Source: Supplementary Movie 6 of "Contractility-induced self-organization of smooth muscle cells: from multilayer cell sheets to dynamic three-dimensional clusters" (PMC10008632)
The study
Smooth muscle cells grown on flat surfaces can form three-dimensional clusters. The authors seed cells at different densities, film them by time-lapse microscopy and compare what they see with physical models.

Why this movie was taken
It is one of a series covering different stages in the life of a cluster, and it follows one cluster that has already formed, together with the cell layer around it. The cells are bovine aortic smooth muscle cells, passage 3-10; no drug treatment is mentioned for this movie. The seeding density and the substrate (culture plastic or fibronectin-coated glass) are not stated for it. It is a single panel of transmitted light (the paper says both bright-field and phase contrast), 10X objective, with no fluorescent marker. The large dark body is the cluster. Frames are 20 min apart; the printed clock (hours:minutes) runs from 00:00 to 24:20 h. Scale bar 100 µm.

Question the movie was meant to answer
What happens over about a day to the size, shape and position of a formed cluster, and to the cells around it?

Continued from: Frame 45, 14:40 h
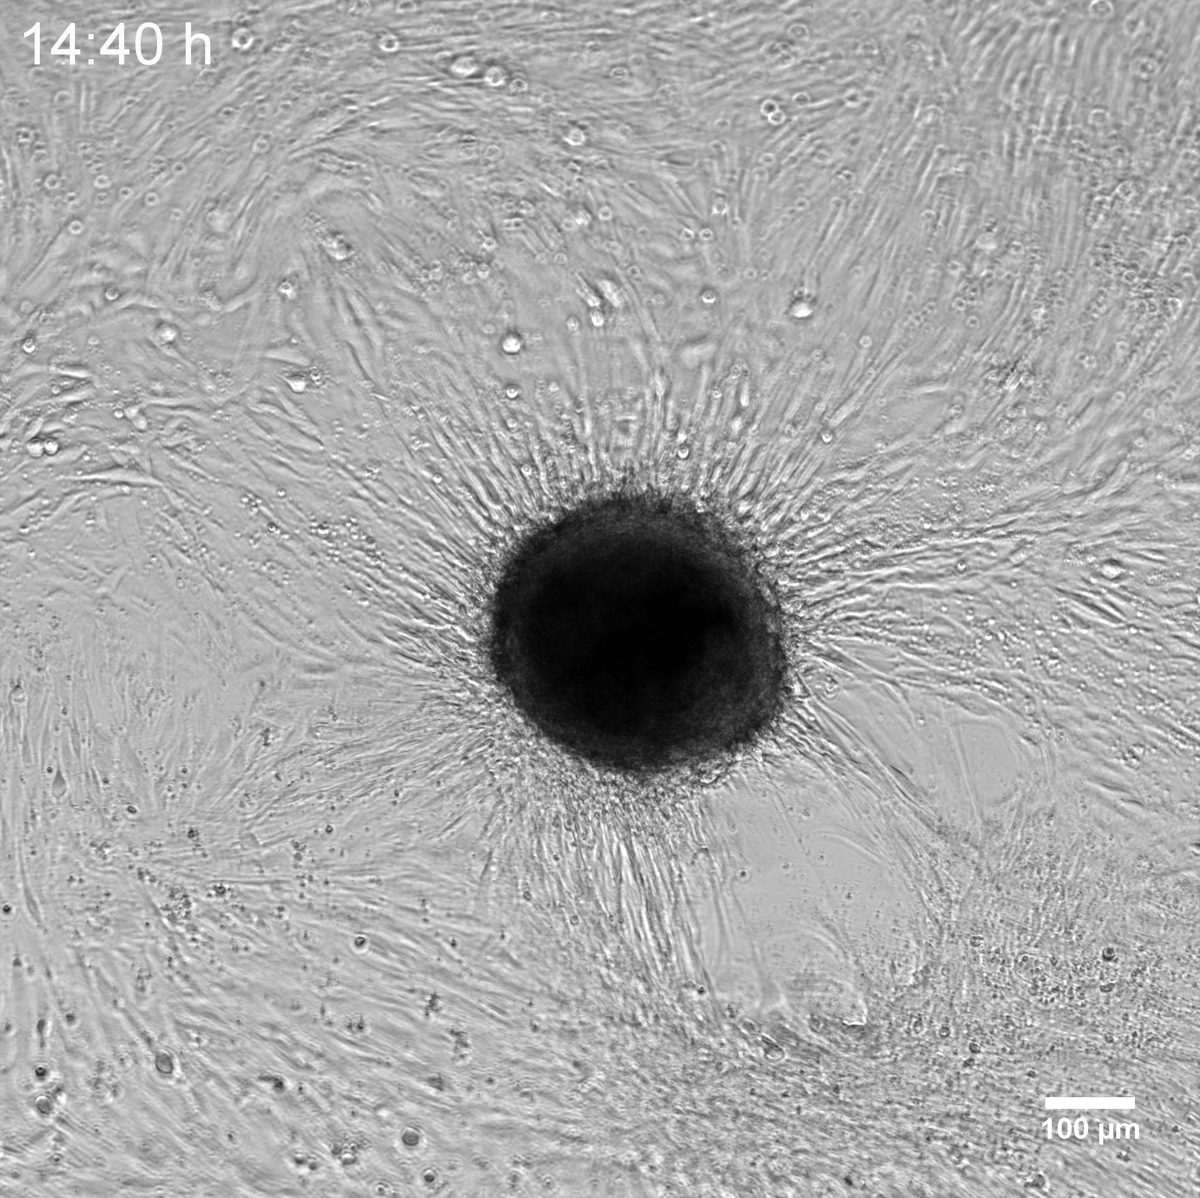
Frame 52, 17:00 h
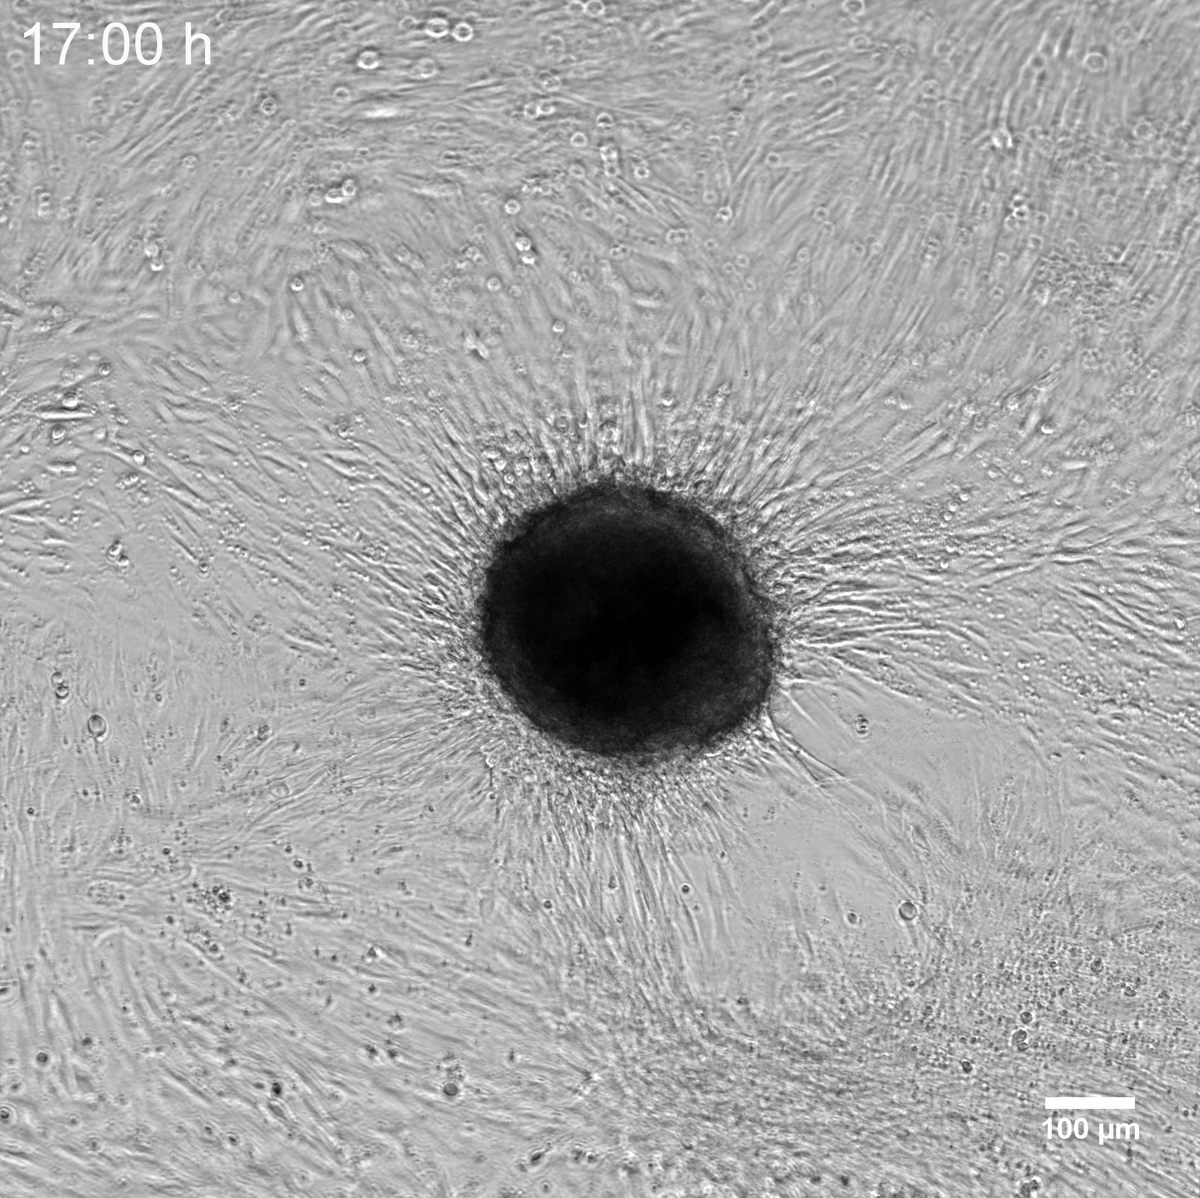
The last bridge across the tear is failing, and the cluster continues to creep away from it. The bundle from the blunt corner still spanned the gap at 14:40; it thins and frays, and by 17:00 only a short, forked stub of about 100 µm stands out, so the two clearings have nearly merged. The cluster shifts roughly 20 µm up and left. It goes fastest in the first hour, at over 10 µm/h, then slows to about 5 µm/h. This hours-long decay, rather than a sudden recoil, suggests slow slippage of adhesions as the opposing rows dominate, until pulls rebalance. It stays near 320 µm across and keeps its corner where the remaining cells attach, supporting local anchorage.

Crowded, partly rounded cells now thicken the collar above, ahead of the movement, and its radial rows are less ordered. They could be compressed, or relaxing as the cluster approaches; entry into it is not visible.

The layer is beginning to repair the tear. Clear space peaks around 15:20 and then shrinks. The gap's sharp, curved far border is lost after 16:00, and thin, elongated cells occupy its margins, probably by respreading and crawling in from the surrounding layer and the strands below, which look less taut.

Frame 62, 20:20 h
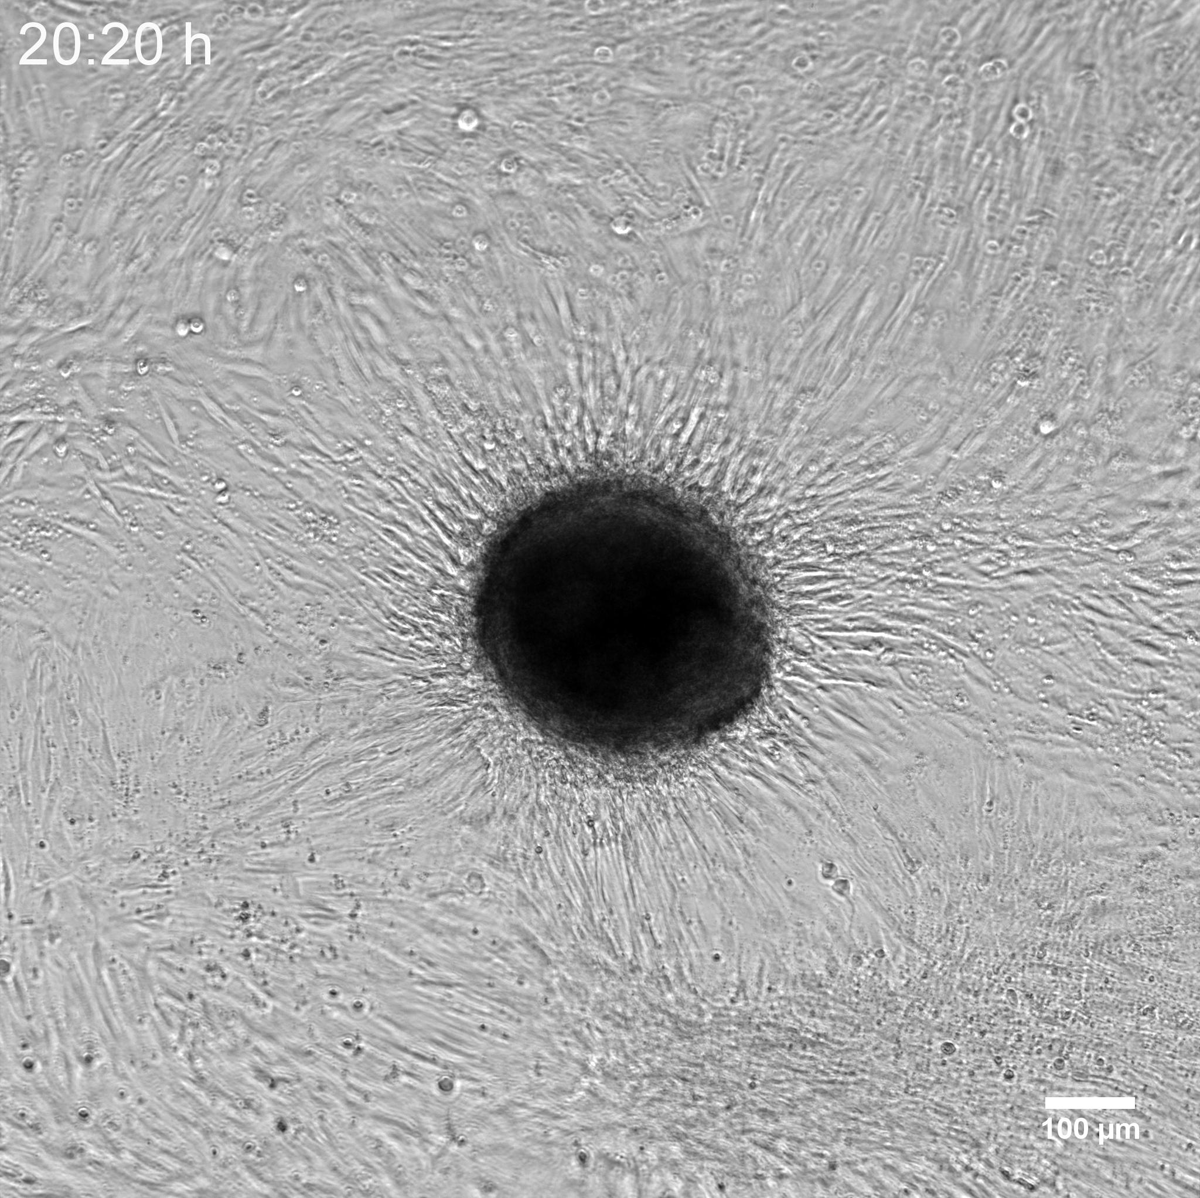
The layer repairs the tear and reattaches to the cluster, whose drift nearly stops. The forked stub shortens after 17:40 and has lost its distinct outline by about 19:20, probably because its last adhesions released. Over the same hours, thin cells spread through the gap, filling most of it by about 18:40, and line up radially. By 20:20 fine strands again run from the lower open flank into the layer, though more sparsely than elsewhere. Division supplies some of these cells: one cell within the gap rounds up and splits in two by 17:40, and another does so at 20:20. Respreading layer cells and cells crawling out of the cluster could supply the rest; their origin is not resolved.

The cluster moves only about 8 µm, up and left, and stays near 320 µm across. The inward creep of the cells around it falls to about 1 µm/h, as if the tear had relieved tension in the fringe, so renewed attachment has probably helped rebalance traction. The cluster's edge where the stub was anchored flattens from about 19:40, leaving a blunt corner just above. The surface may be relaxing after losing that pull, or being reshaped by the new attachments.

Above, the crowded, rounded cells give way to longer radial rows, which favours temporary crowding or relaxation over mass entry into the cluster.

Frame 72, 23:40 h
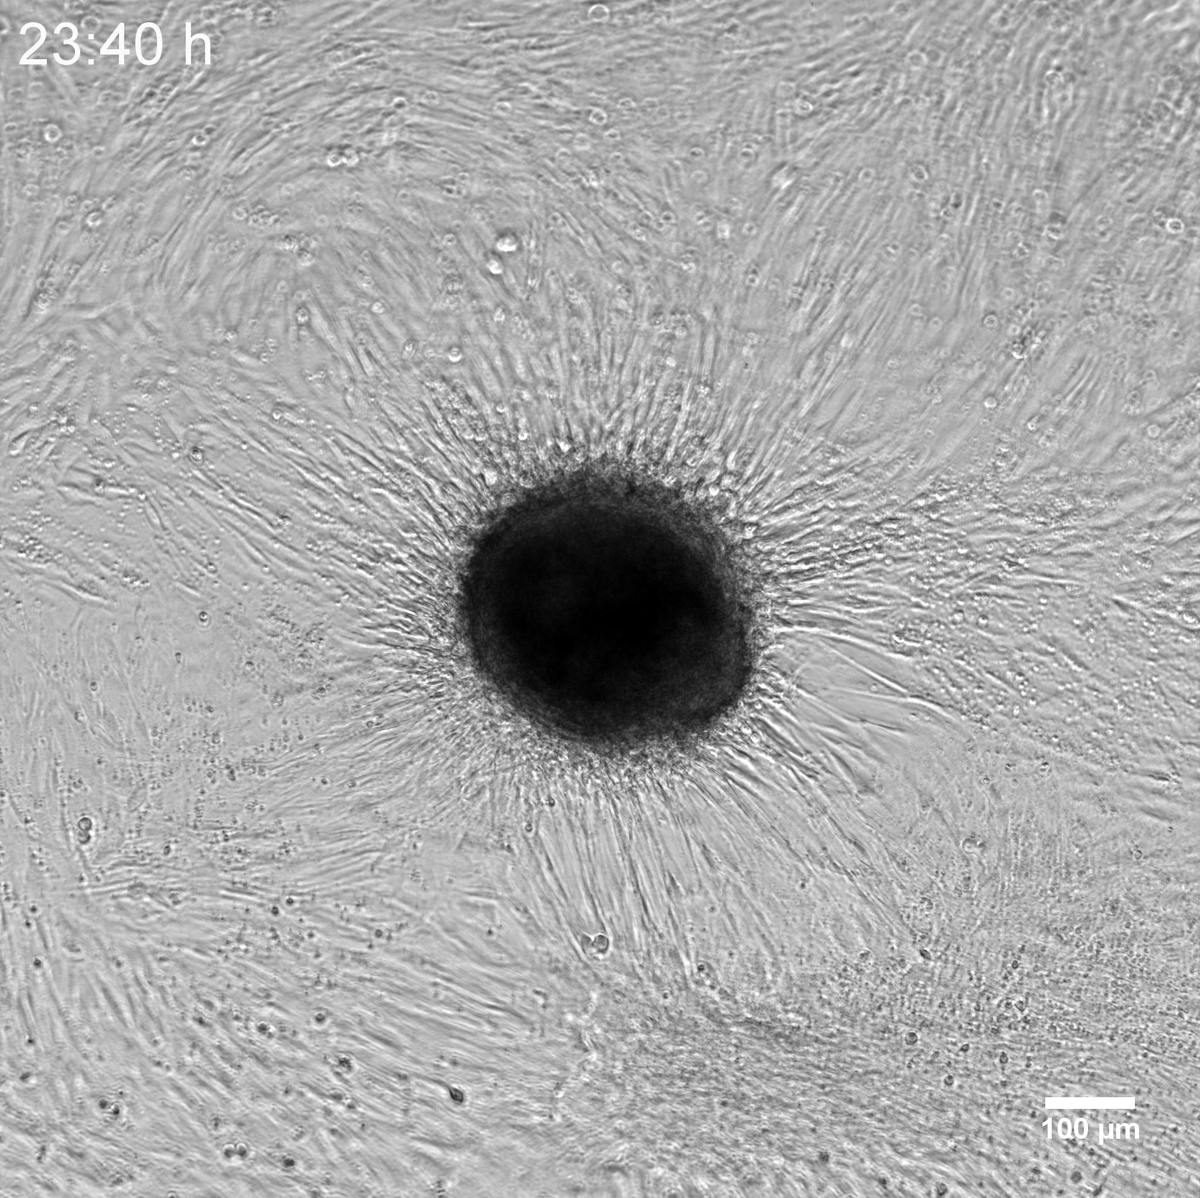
The fringe on the open flank fails a second time, and the cluster again moves away from it. Until about 23:00, cells from the healed tear form longer, denser radial strands across the lower part of that flank, as expected of a patch regaining grip and tension. From about 23:20, clear spaces open next to the cluster, crossed by only a few thin, straight strands. The opening lies higher on the flank, where the smaller clearing had been; the strands that refilled the large gap still hold.

The cluster shifts about 18 µm left and slightly up. It picks up speed before the opening is plain, reaching about 6 µm/h by 21:40-22:20 and 9-12 µm/h at the end. So released traction cannot have started this movement, though it probably added to it; stronger pull from the opposite side, or the moving cluster overloading the strands, fits the order better.

The flattened edge fills out to a rounded shoulder while the strands re-form, either pulled out by them or smoothed by surface tension. The cluster is near 320 µm across. Crowded cells again roughen the upper collar, mainly from 22:00. Recurrence after the first tear suggests a cycle of anchoring, tension and rupture, with turnover concentrated in the attachments rather than the cluster's bulk.

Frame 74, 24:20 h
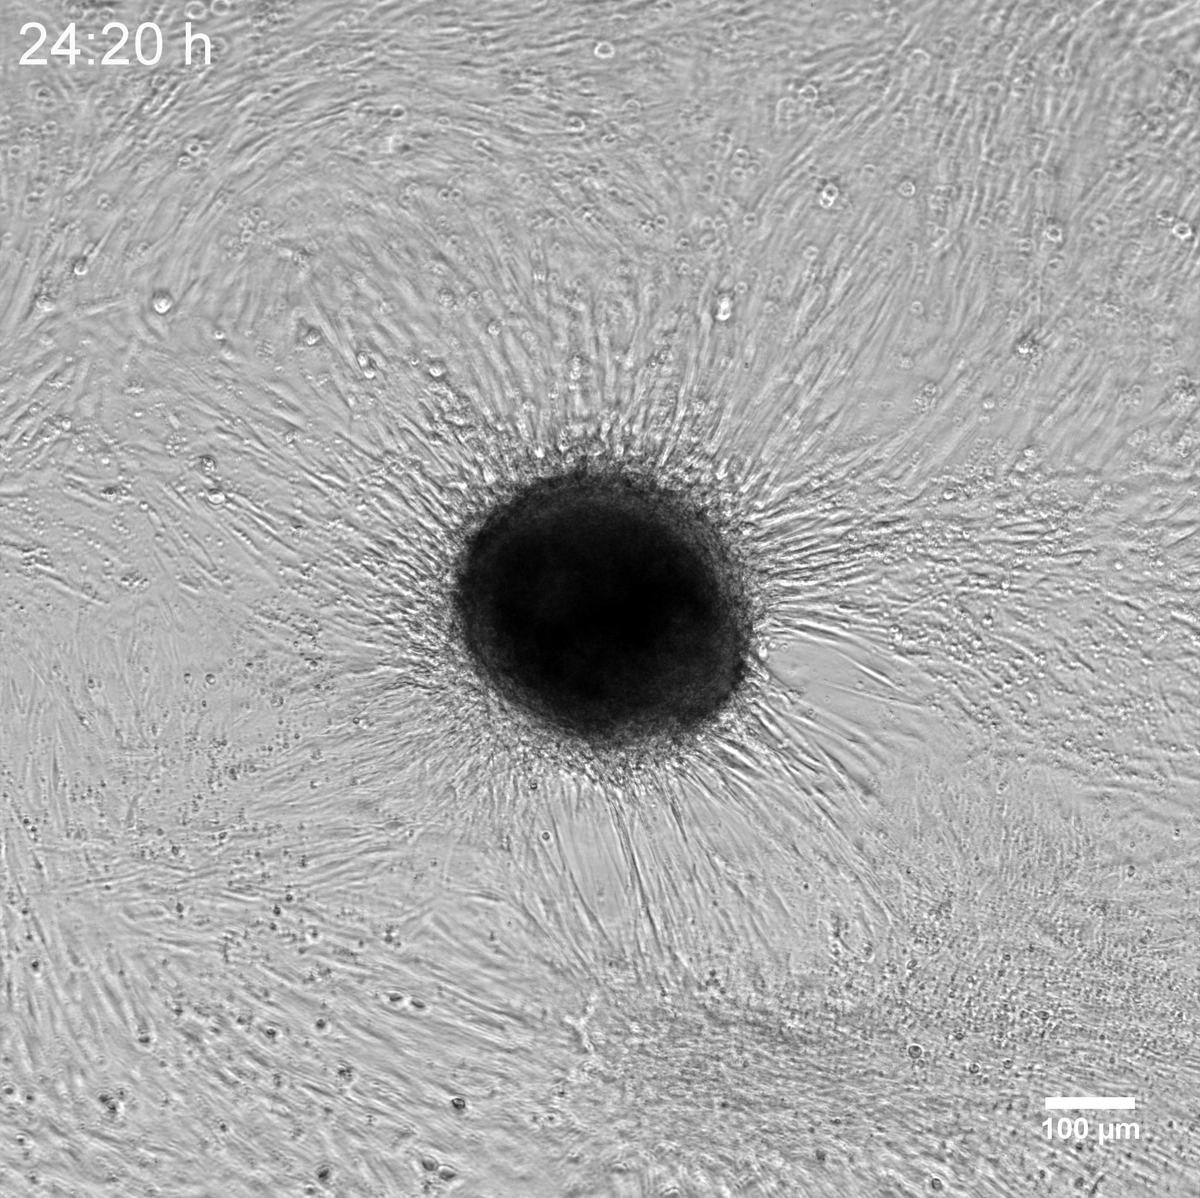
The second tear widens and the cluster keeps easing away from it. On the open flank, the clear space spreads between 23:40 and 24:20, leaving only a few fine strands across it. Below it, neighbouring cells gather into thicker, straighter bundles that converge on the cluster and cover the site of the first large gap, where one more cell divides at 24:00. A narrower slit opens in the dense array under the base by 24:00 and persists. Tension is probably pulling cells together sideways as some of their links fail, so the layer splits along its radial alignment; local detachment could look similar. The cluster shifts only about 6 µm, up and left, over these 40 minutes, but at about 10 µm/h it is among its faster moves, so the remaining attachments slow it without holding it still.

Over the day, the cluster stays compact and nearly round without spreading or fusing, but it shrinks a little: its outlined area falls by about 7%, roughly 331 to 318 µm in mean diameter, mostly before and during the first tear. The narrowing is greater across its short axis, so it ends slightly more oval. Cells near its edge are meanwhile drawn toward it, so slow compaction, or cells packing into the collar rather than the body, fits better than net growth. Its position and local outline change along with its attachments, suggesting a stable, cohesive body held in a mechanically active layer. Balanced entry and exit of cells cannot be excluded.

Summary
Smooth muscle cells pull on one another and on the substrate through actomyosin. Here a compact, nearly round cluster, roughly 330 µm across, sits among radial attached cells whose opposing pulls probably hold it in place. Cells beside it creep toward it at about 1-4 µm/h for most of the day, so the fringe is drawn in. From 00:00 to about 11:00 the cluster drifted mainly toward its base, then turned left, while the upper radial rows lengthened. From about 10:40 the lower open flank thinned, and between 12:40 and 14:40 its taut strands gave way. Their two sides parted, and the cluster moved up and left at up to about 15 µm/h. The last bridge failed by about 19:20, while layer cells, including cells dividing in the gap, refilled it; by 20:20 fine strands ran there again and drift had nearly stopped. Leftward movement picked up from about 21:40, and from 23:20 a second, smaller tear opened higher on the same flank. Traction imbalance probably drives this motion. The cluster's outlined area shrank by about 7% over the day.

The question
Largely answered for this cluster. It persists for the day without spreading or fusing, and compacts slightly: mean diameter falls from about 331 to 318 µm (00:00 versus 24:20), most of it by 14:40. Its short axis narrows by about 5-6% and its long axis by under 2%, so it becomes slightly more oval. The size depends on where the blurred edge is drawn, but the shrinkage does not. Transient corners and flattening appear (14:40, 20:20). It travels about 85 µm net, mostly left, first down and then up. A shared jump of the whole field, about 8 µm near 05:00, is stage movement; measured against the surrounding layer the net travel is similar, though layer flow may still contribute. Surrounding cells become more radially ordered and are drawn inward, tear (14:40), reattach (20:20) and tear again (24:20). Forces, thickness and cell exchange remain unresolved, and one cluster cannot show typical behaviour.

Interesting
1. The layer tears twice on the same flank, but not at the same spot. The first large gap refills and its new strands hold, while the second tear opens beside it, where only a small clearing had formed. Weak adhesion or uneven tension on that flank could explain this, and repair may have shifted the weak point. The cluster was already moving before the second tear, so rupture may follow its movement as well as release it. I am confident of the places and order, less so of the cause. Traction force microscopy, laser cutting of strands and mild myosin inhibition would test it.

2. Radial order spreads into the layer above the cluster, where sparse, mixed cells at 00:00 become aligned rows by 12:20, lose order near the cluster after the first tear and regain it by 20:20. The cluster may act as an organising centre that aligns cells by tension, though division and crowding could add to it. The alignment is clear, the mechanism is not. Track labelled nuclei, measure orientation over time, and compare with division blocked or the cluster removed.

3. Cells are drawn toward the cluster while it shrinks. The incoming cells may pack into the collar, which is crowded above around 17:00 and from 22:00, or join the body as it compacts. The inward drift is clear on average, but no cell is seen to enter. Confocal imaging of mosaic-labelled cells would show which.

